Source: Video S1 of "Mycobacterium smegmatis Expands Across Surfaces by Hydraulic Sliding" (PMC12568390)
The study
The authors grow M. smegmatis, a bacterium without flagella, on soft 7H9 medium set with different gelling agents, and examine how its colonies are built and how they spread. On 0.2% Noble agar they obtain "digitate" colonies, which have centimetre-long finger-like protrusions radiating from the centre.

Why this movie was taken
It is part of the basic description of a digitate colony protrusion. A protrusion is viewed under a dissecting microscope (×4 magnification is given for the stills from this movie) while the plate is rocked backwards and forwards, so the whole view may shift. The authors refer to a "central core" running along the protrusion and to bacterial aggregates in it. Single panel; no stain or fluorescent marker is mentioned, so colours are not reporters. Colonies were typically studied about 3 days after inoculation at 37°C; the exact age here is not stated. No clock, scale bar or frame interval is given.

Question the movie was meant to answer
When the plate is rocked, which parts of the protrusion, if any, move relative to the rest, and how?

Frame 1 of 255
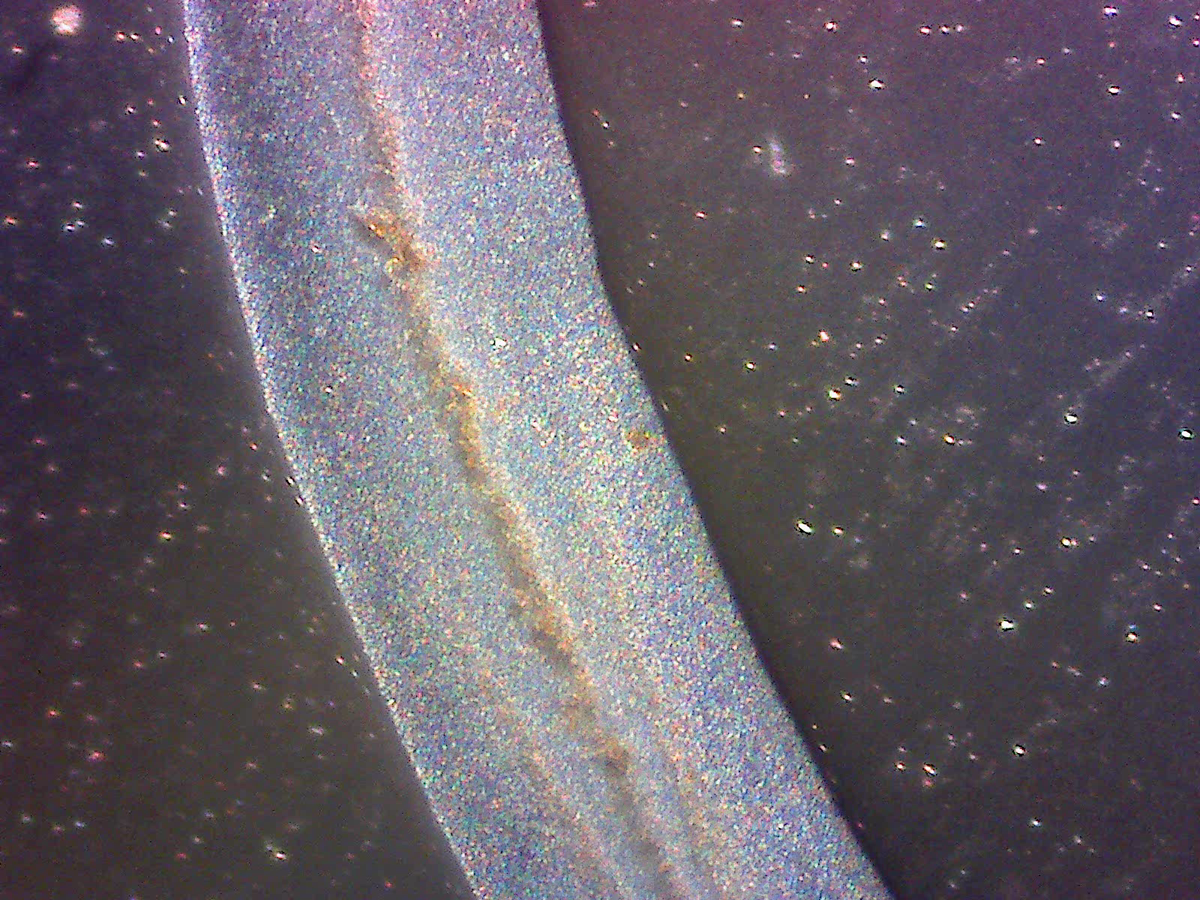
A finger of an M. smegmatis colony lies across soft agar as a population of cells without flagella, so its spread has to come from growth and passive physical forces. In other work, mycobacterial sliding is attributed to cells pushing outward as they divide, helped by surface glycopeptidolipids that lower friction; on gel this soft and wet, fluid held in or under the colony may also contribute.

The protrusion has two visible parts. A broad, finely granular sheet, probably a fairly even layer of cells, ends at smooth, sharp margins. Along its middle runs the central core, where bacteria have gathered into an irregular, denser strand of clumps, including one large aggregate that juts sideways. Mycobacteria clump readily because their mycolic-acid envelopes are hydrophobic. Fainter strands run beside the core at one end, and a small separate aggregate sits near one margin, so clumping is not confined to the core.

Rocking tests how these parts are held. Aggregates bound to the sheet or agar should move only with the plate, while aggregates suspended in fluid should slide past the margins and the specks in the surrounding agar. For now the core looks continuous, but a single frame cannot tell whether it is anchored or loose.

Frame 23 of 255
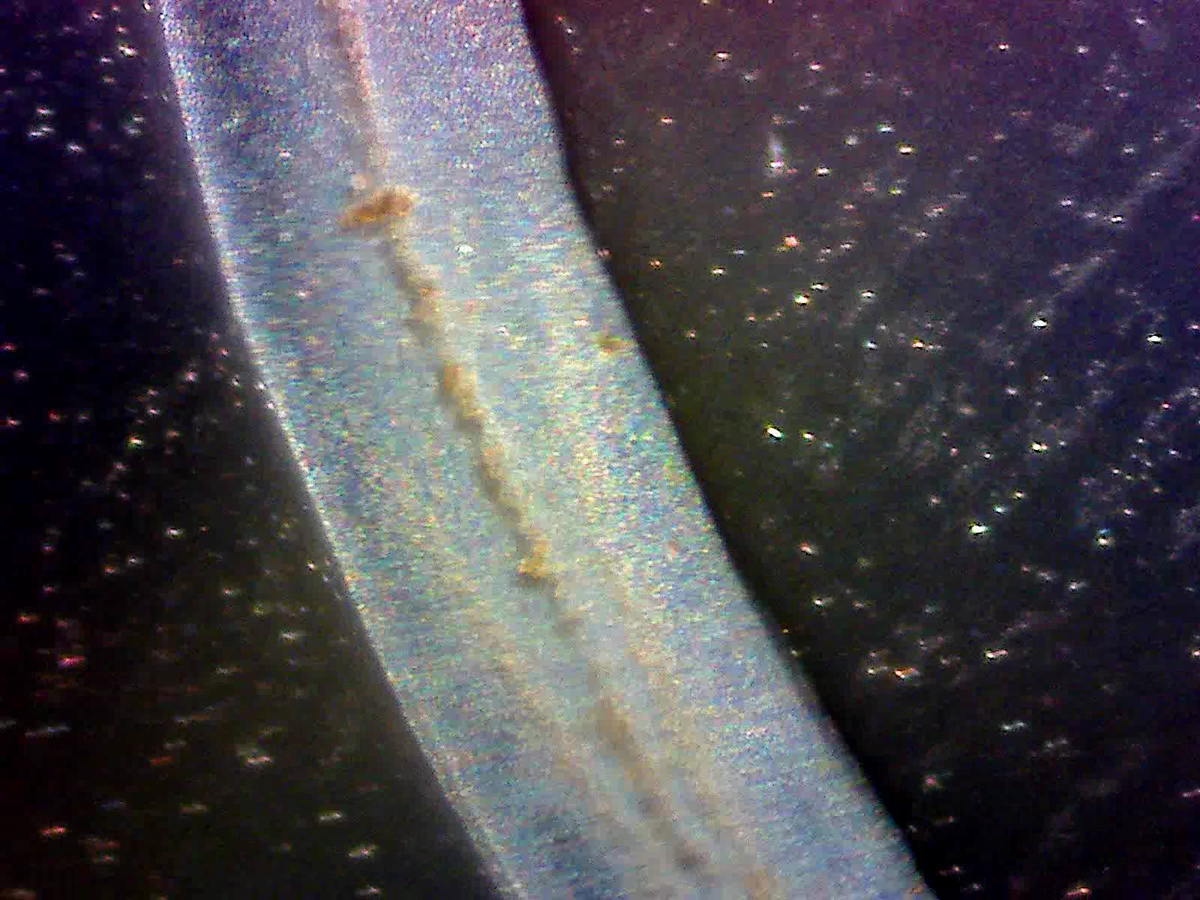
The core is loose: rocking makes it slide lengthwise inside the protrusion, so at least the middle of this finger behaves as a fluid-filled channel. At first everything stays still. The large core aggregate then runs along the finger, toward the end with the side strands, by about six-tenths of its width, and swiftly reverses about two-thirds of the way back, while the margins keep their shape. The reversal fits liquid flow driven by tilting, not bacterial motility.

The small aggregate near the margin shifts slightly against the agar specks, but the granules around it shift equally, probably because tilting changes the viewing angle onto specks at another depth. Within the finger it stays put. The large aggregate swivels as a unit and stays intact, so its cells are cohesive. A clump farther down the core slides only about a fifth as far, so the strand bunches and re-extends, which suggests flexible links.

The granules of the sheet keep the same pattern across this round trip, even above the core. The visible sheet is therefore a coherent film that does not flow, probably lying over the liquid that carries the core.

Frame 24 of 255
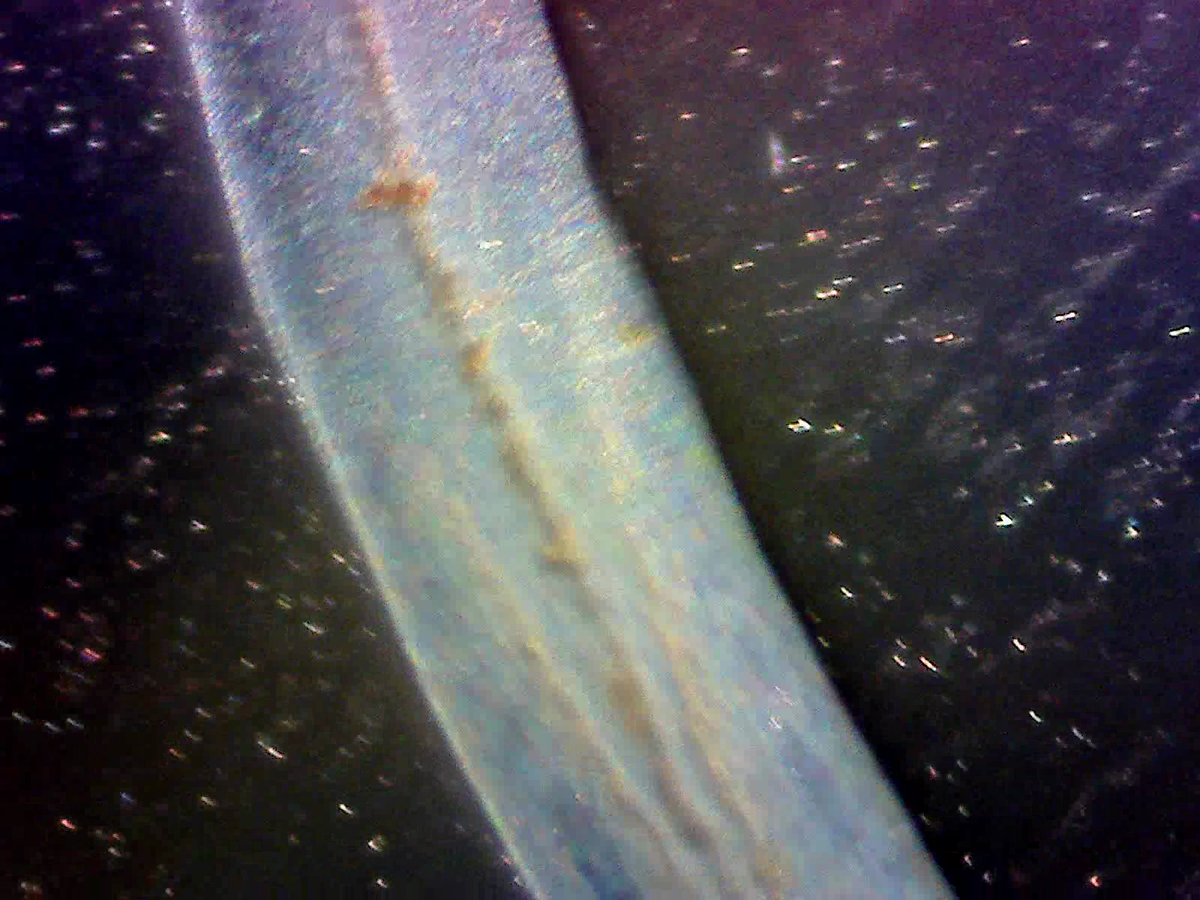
The core is still moving within its channel, but only slightly in this single frame step, because most of the displacement is the whole plate being carried along. Measured against the agar specks, the large aggregate and a clump just beyond it slip a short way along the finger, away from the end with the side strands. The compact clump farther down the core and the small aggregate near the margin barely change position. This uneven slip suggests that the core is not a rigid rod: its clumps probably have weak, flexible links, with local drag or flow differing along its length, although motion blur makes such small differences uncertain.

The side strands flanking the core now look clearer and run parallel to it, probably bacteria drawn out along the direction of flow. They were already faintly present, so sharper contrast, not new assembly, likely explains the change. The margins keep their shape and move with the agar, as expected if they confine the mobile material.

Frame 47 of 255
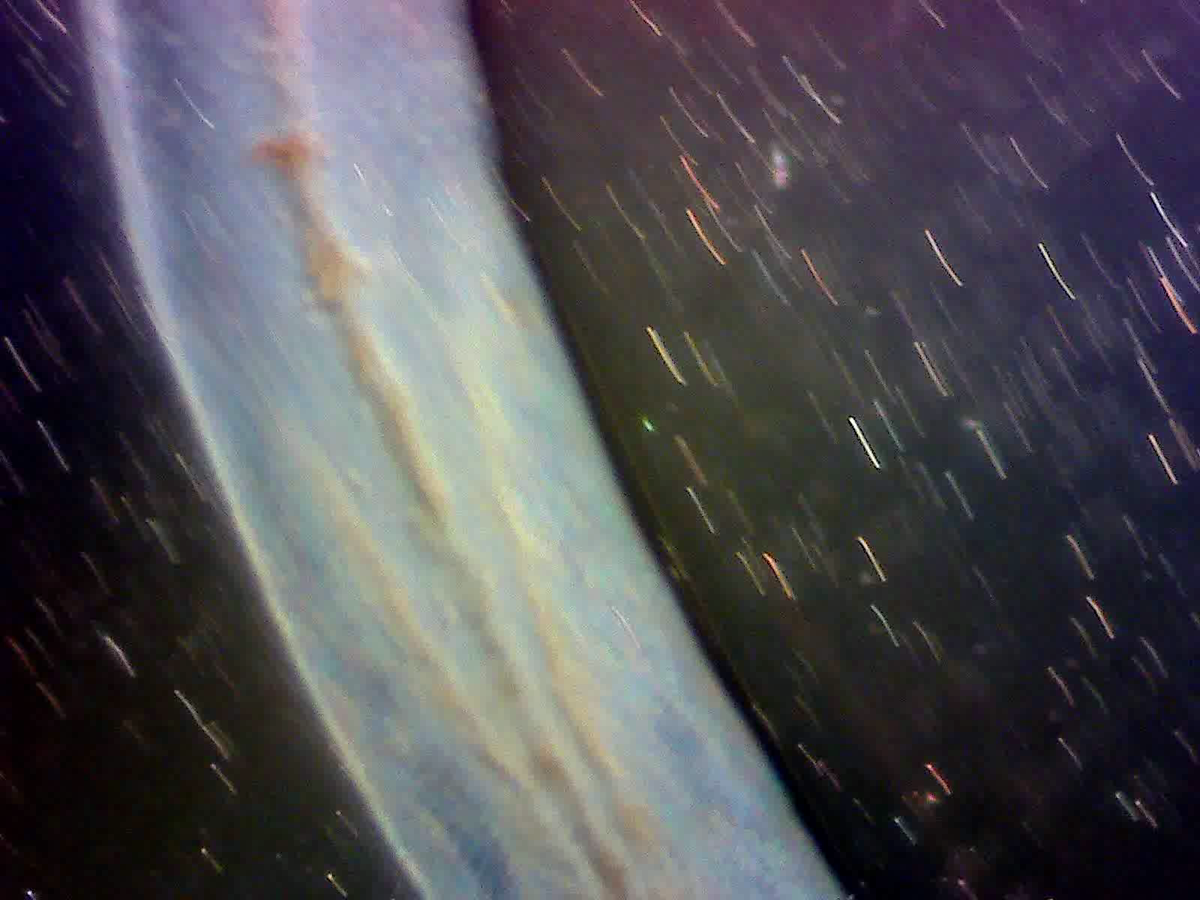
The core makes a full round trip along the protrusion, so its bacteria ride in liquid that reverses with the rocking, as expected for tilt-driven sloshing. The large aggregate first runs away from the end with the side strands and out of view. It then returns, slowly at first and faster at the end, coming close to its starting place within the finger and still moving fast. The excursion exceeds half the finger's width, while the small marginal aggregate keeps its place among the sheet's granules.

The core also deforms: on the return, the large aggregate closes on the next clump, which starts back later. Probably flexible, cohesive links, perhaps bacterial cords, let the strand bunch and stretch without breaking.

The margins keep their form, and the sheet's granules hold one rigid pattern even where the core slides beneath them, so the visible film again shows no flow. The side strands look clearest while the plate moves, so motion blur probably exaggerates their alignment.

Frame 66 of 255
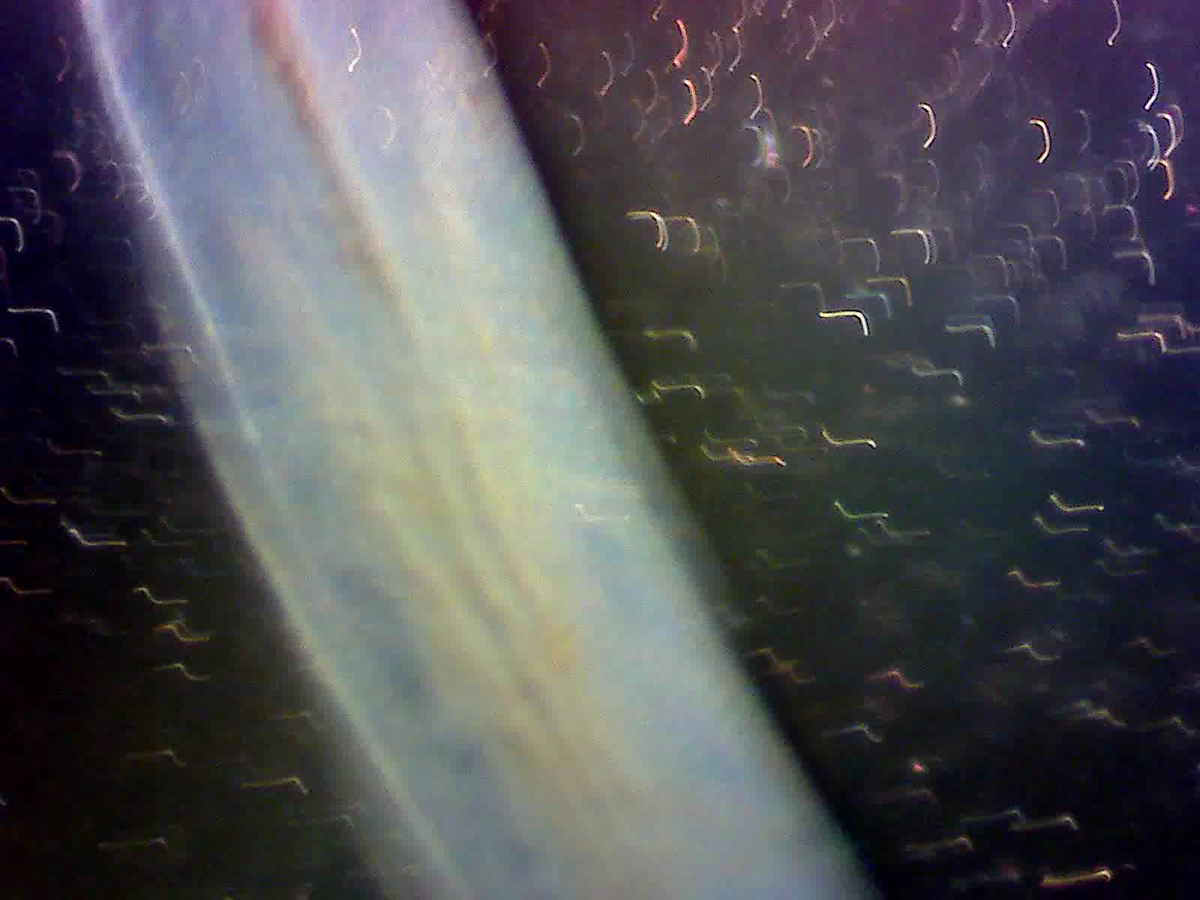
The core goes through another reversal, and the flow now looks largely confined to a lane around it. The large aggregate surges toward the end with the side strands by about one whole finger width within a few frames, then nearly halts. Meanwhile the compact clump ahead of it keeps going, roughly doubling the gap between them. The core then swings rapidly back the other way, leaving a thinner, beaded strand in the middle of the finger. This lag and stretching fit clumps joined by weak, flexible links and dragged by reversing liquid. The large aggregate also changes outline, probably by turning or flexing.

By contrast, the small marginal aggregate, the side strands and a darker patch in the cell sheet barely shift relative to one another. This weakens my idea that the side strands are currently drawn out by flow; they are more likely attached, or lie in slow fluid. When the view sharpens again, the sheet's granules still have their earlier arrangement, so a stationary film seems to roof the moving core. In the current frame plate-motion blur hides the core's latest movement.

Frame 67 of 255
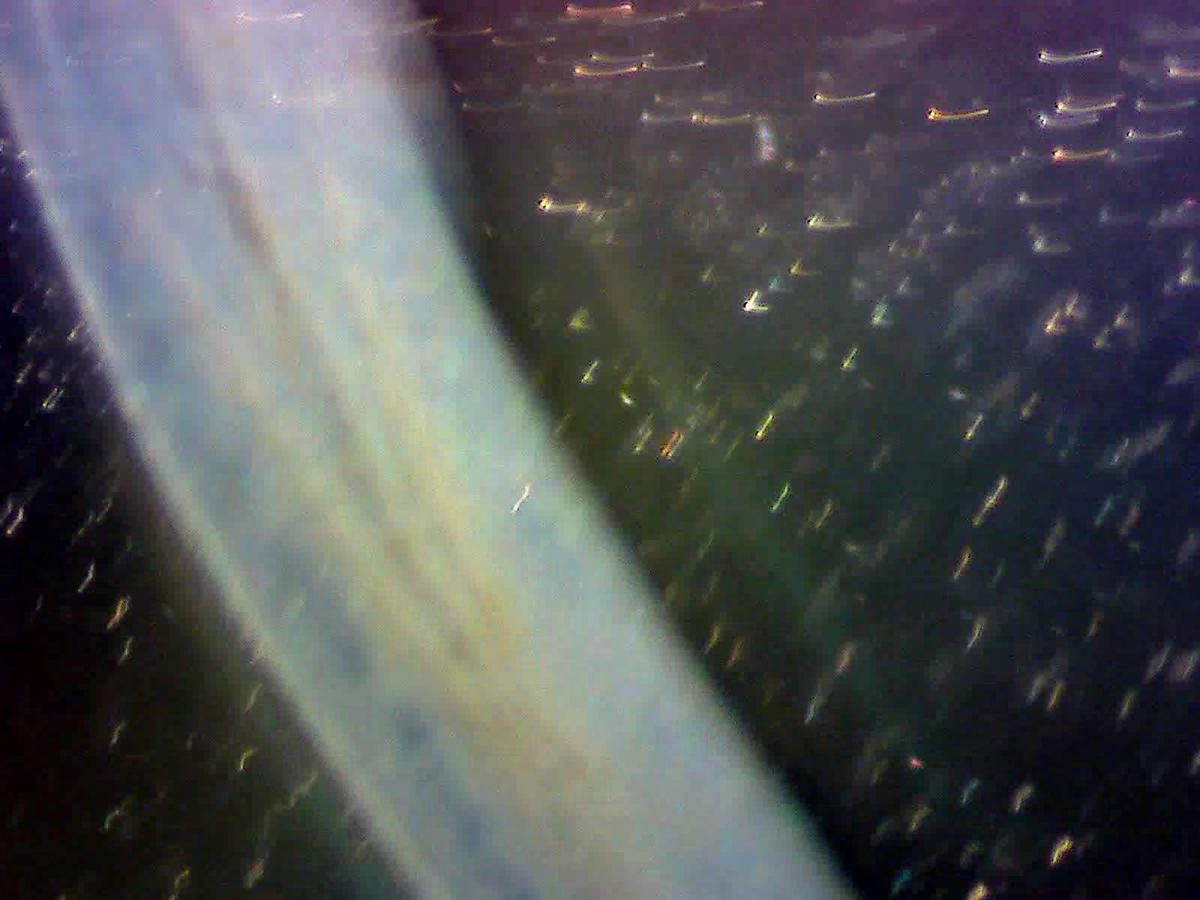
The core is probably still riding the return flow away from the end with the side strands, but now only slowly. Most of the displacement in this step is the whole plate being carried along. Measured against specks at the same level, a darker clump in the core slips about a tenth of the finger's width lengthwise, which is close to the limit the motion blur allows. Such a small slip could mean the liquid is slowing, though one step cannot show that.

The core remains a thin, unbroken strand, so its links have held through this part of the swing. The side strands and the darker patches in the cell sheet stay nearly fixed relative to the agar, which again suggests that they are attached or lie in slow fluid. The finger's apparent bend is probably a camera-readout distortion, because the specks shift by similarly uneven amounts, so it is not evidence that the margins flex.

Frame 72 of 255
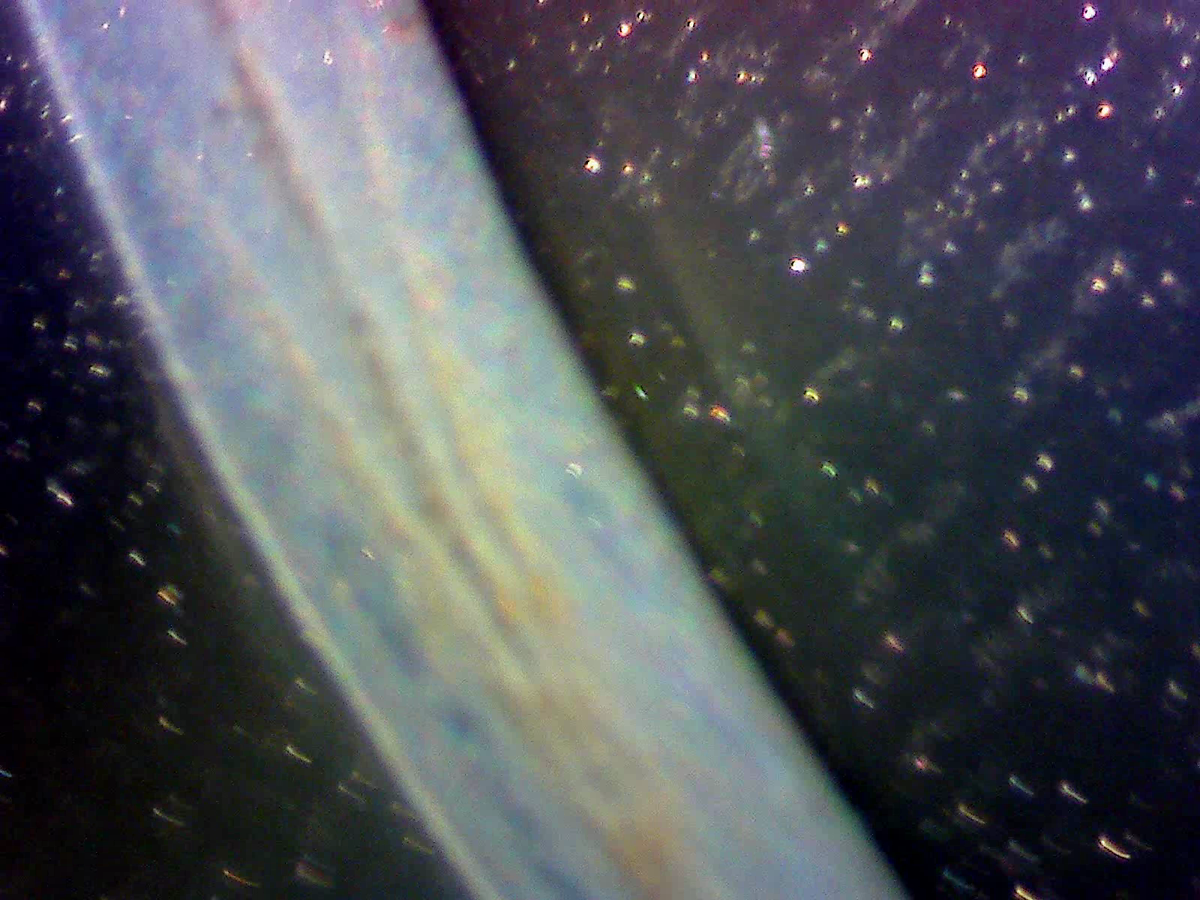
The core has nearly stopped within its channel, which supports the idea that the return flow was dying away. After a last slip of perhaps a tenth of the finger's width at the start, its dark central clumps keep almost the same positions relative to the amber clump among the side strands. Their spacing also barely changes, so the strand is being neither stretched nor bunched, as expected when little flow pulls on its links.

A large, compact aggregate comes into view at the end with the side strands. The plate's shift largely accounts for this, with at most a slight slip of its own. The aggregate that slid earlier left at the opposite end, so this is probably another one.

The core now travels with the plate instead of lagging behind, so a small plate shift alone does not set it sliding. Drag in shallow liquid probably couples it to the surroundings, while sustained tilt drives the larger excursions. This could be a brief pause before reversal or a settled position. The side strands and patchy cell layer also stay in place, so they reveal no separate flow.

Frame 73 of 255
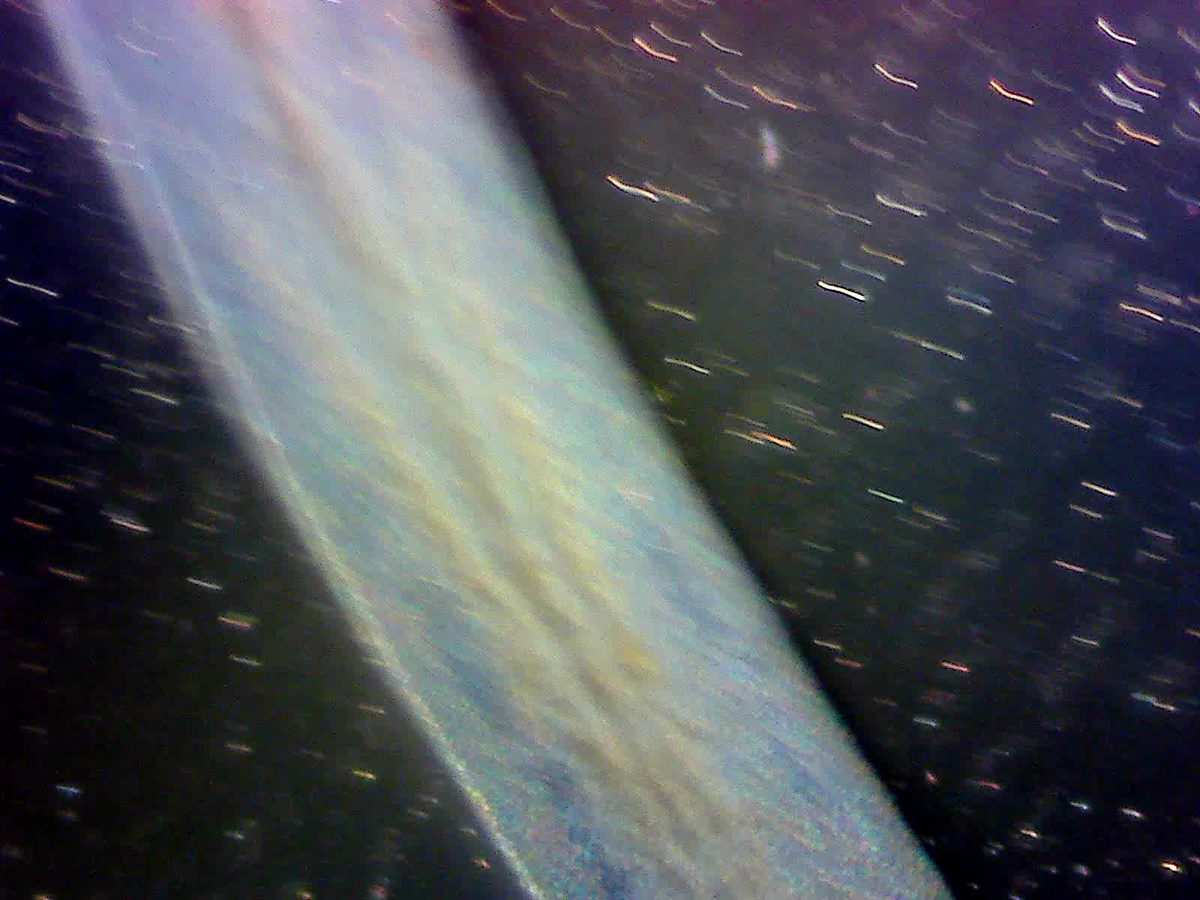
The core shows no slip that can be separated from the movement of the finger in this single step, so it is still unclear whether the last stillness was a pause or a settled position. Most of the displacement is the whole plate being carried along. The amber clump beside the dark strand goes slightly farther than the agar specks, but the side strands around it do the same. This is more likely a changing viewing angle as the tilt alters than aggregates carried by liquid.

The core strands remain continuous, so nothing shows their links breaking. Their broader look, and the fine oblique hatching across the cell sheet, follow the blur of the specks and are not evidence of bacterial realignment or of flow in the sheet.

